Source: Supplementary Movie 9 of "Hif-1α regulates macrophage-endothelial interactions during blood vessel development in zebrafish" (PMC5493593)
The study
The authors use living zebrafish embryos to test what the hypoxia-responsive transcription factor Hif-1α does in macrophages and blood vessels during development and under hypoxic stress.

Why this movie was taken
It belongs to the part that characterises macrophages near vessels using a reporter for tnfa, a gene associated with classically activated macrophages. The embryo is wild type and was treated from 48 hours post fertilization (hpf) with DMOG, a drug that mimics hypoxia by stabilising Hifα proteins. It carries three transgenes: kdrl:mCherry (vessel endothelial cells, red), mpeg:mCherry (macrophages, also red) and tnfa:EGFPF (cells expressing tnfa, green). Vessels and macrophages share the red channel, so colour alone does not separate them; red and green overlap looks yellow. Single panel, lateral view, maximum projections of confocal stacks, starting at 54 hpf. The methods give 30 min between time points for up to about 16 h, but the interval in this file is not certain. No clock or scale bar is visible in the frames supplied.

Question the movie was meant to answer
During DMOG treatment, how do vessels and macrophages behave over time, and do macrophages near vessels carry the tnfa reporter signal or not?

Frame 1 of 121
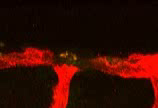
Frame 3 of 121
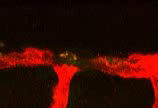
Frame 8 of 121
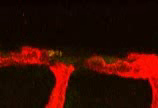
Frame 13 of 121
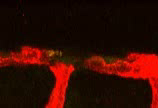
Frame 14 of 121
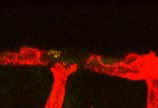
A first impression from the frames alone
The brightest tnfa-channel object carries both signals in step and brightens together, which looks like an autofluorescent pigment cell. Seen: small granules carry tnfa-channel and mCherry-channel signal together, move farther than the tissue, and brighten strongly in both channels. No mCherry-filled body and no membrane outline appears, although a farnesylated EGFP should tend to outline a cell. Known: developing xanthophores autofluoresce and lie dorsally at this stage. Inference: the object most easily scored as a tnfa-positive perivascular macrophage may not be one. This bears directly on the movie's question. A macrophage holding ingested material remains possible.

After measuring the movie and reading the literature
Published "activated macrophages" may be glowing pigment cells
In one movie, the yellow objects that a zebrafish study labels as tnfa-positive macrophages near a damaged vessel resemble naturally fluorescent pigment cells at least as much as macrophages, and the movie alone cannot decide between them.

Whether the brightest object here is a macrophage cannot be settled from these files: no reporter-negative sibling, spectrum or separate cell marker exists, and the nearest control, macrophage ablation, goes against pigment.

What is seen is firm but comes from one embryo. The file holds about 20 distinct images, each repeated. In 20 of 20, granules above the dorsal vessel carry red and green together. Summed green rises more than tenfold, partly through area, red rises with it, and their ratio stays between about 0.6 and 1.0. Red clips late, so the slight upward trend means nothing. Almost no granule pixel is green without red, although the same mask finds red-poor green haze in muscle. Pixel correlation is only 0.56-0.74 in the first six images and higher afterwards. No filled body or membrane outline is visible. The granules step up to about 16 pixels relative to tissue but show little net travel, if identity is kept through the images where two objects lie close together.

For a pigment cell: in Movie 7, same drug and stage but no tnfa reporter, 3 of 3 followed dorsal red objects travel with the vessels and brighten 1.4- to 3.2-fold, unevenly. Dorsal tracks there last up to 24 of 24 samples, against at most 3 elsewhere. The paper that made this reporter marks autofluorescent xanthophores in it, and xanthophore autofluorescence is dorsal and detectable after 40 hpf.

Against: Movie 1 has similar static dorsal cells from about 30 hpf, too early for pigment glow, and there persistence fails to separate dorsal from other red objects. Ablated Movie 3 lacks the row at a similar red floor, as does an ablated DMOG embryo at 54 hpf (Fig 4k). Green from Movie 7's objects cannot be separated from EGFP vessels. The granules here are livelier than Movie 7's objects. DMOG raises tnfa:GFP in another study. Movies 4 and 8 are too dark in red to serve as controls.

Fig 8c's white arrowheads, "recruited macrophages", point at these granules. I found no mention of pigment or autofluorescence in the passages searched.

My judgement: xanthophore about 50%, tnfa-positive macrophage 27%, macrophage holding autofluorescent or lysosomal material 18%, artefact 5%. The hazard is known for this line; only its possible occurrence in this printed example is new. The counts in Fig 8d are untested. Reporter-negative siblings at the same settings would decide it.

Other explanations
(a) Genuine tnfa-positive macrophages, as the authors state: about 27%. For: shape changes, steps relative to tissue, place at the vessel gap at the start, two objects late; macrophages occur near the DLAV; dorsal red missing in ablated embryos; DMOG raises tnfa:GFP elsewhere. Against: no visible mCherry-filled body, locked channels, confinement.
(b) Macrophage holding autofluorescent or ingested material, or reporters concentrated in lysosomes: about 18%. For: granules plus movement. Against: no cell body seen; accumulation over most of the movie.
(c) Display, compression or bleed-through artefact: about 5%. Repeated frames exist, but brightness changes at real image changes. Simple vessel bleed-through is unlikely, because saturated red vessels show little green.

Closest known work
Nearest: PMC4521581 (passages opened), the original tnfa:eGFP-F paper. Arrows mark auto-fluorescent xanthophores and asterisks mark auto-fluorescent pigments in the line, including with mpeg1:mCherryF. Same hazard in the same line; differs in site (fin, muscle) and age (3 dpf fins). What is left as new is only the possibility that the objects arrowheaded in Fig 8c of the source paper are an instance, plus their two-channel course over time.
PMC10997200 (passages opened): xanthophore autofluorescence detectable only after 40 hpf, denser dorsally; same place and stage, no macrophage reporter in the passages read.
PMC6776637 (passages opened): DMOG and Hif-1a stabilisation raise tnfa:GFP; favours rival (a) and contrasts with Fig 8b.
PMC7479939, PMC12491826 (abstracts only): macrophages handle pigment-cell vesicles; weakly relevant to rival (b).
PMC5493593: source.

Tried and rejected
Colour ratio of dorsal versus ventral red objects in Movie 7: unusable, EGFP vessels overlap. Track persistence as a general pigment test: works in Movie 7, fails in Movie 1. Bleed-through from vessels: unlikely. Movies 4 and 8 as negative controls: weak, red floors of 3 and 4 versus 21 in Movie 7. Late rise in G/R as EGFP accumulation: rejected, red saturates. Movies 5 and 6 not opened (limit of five).

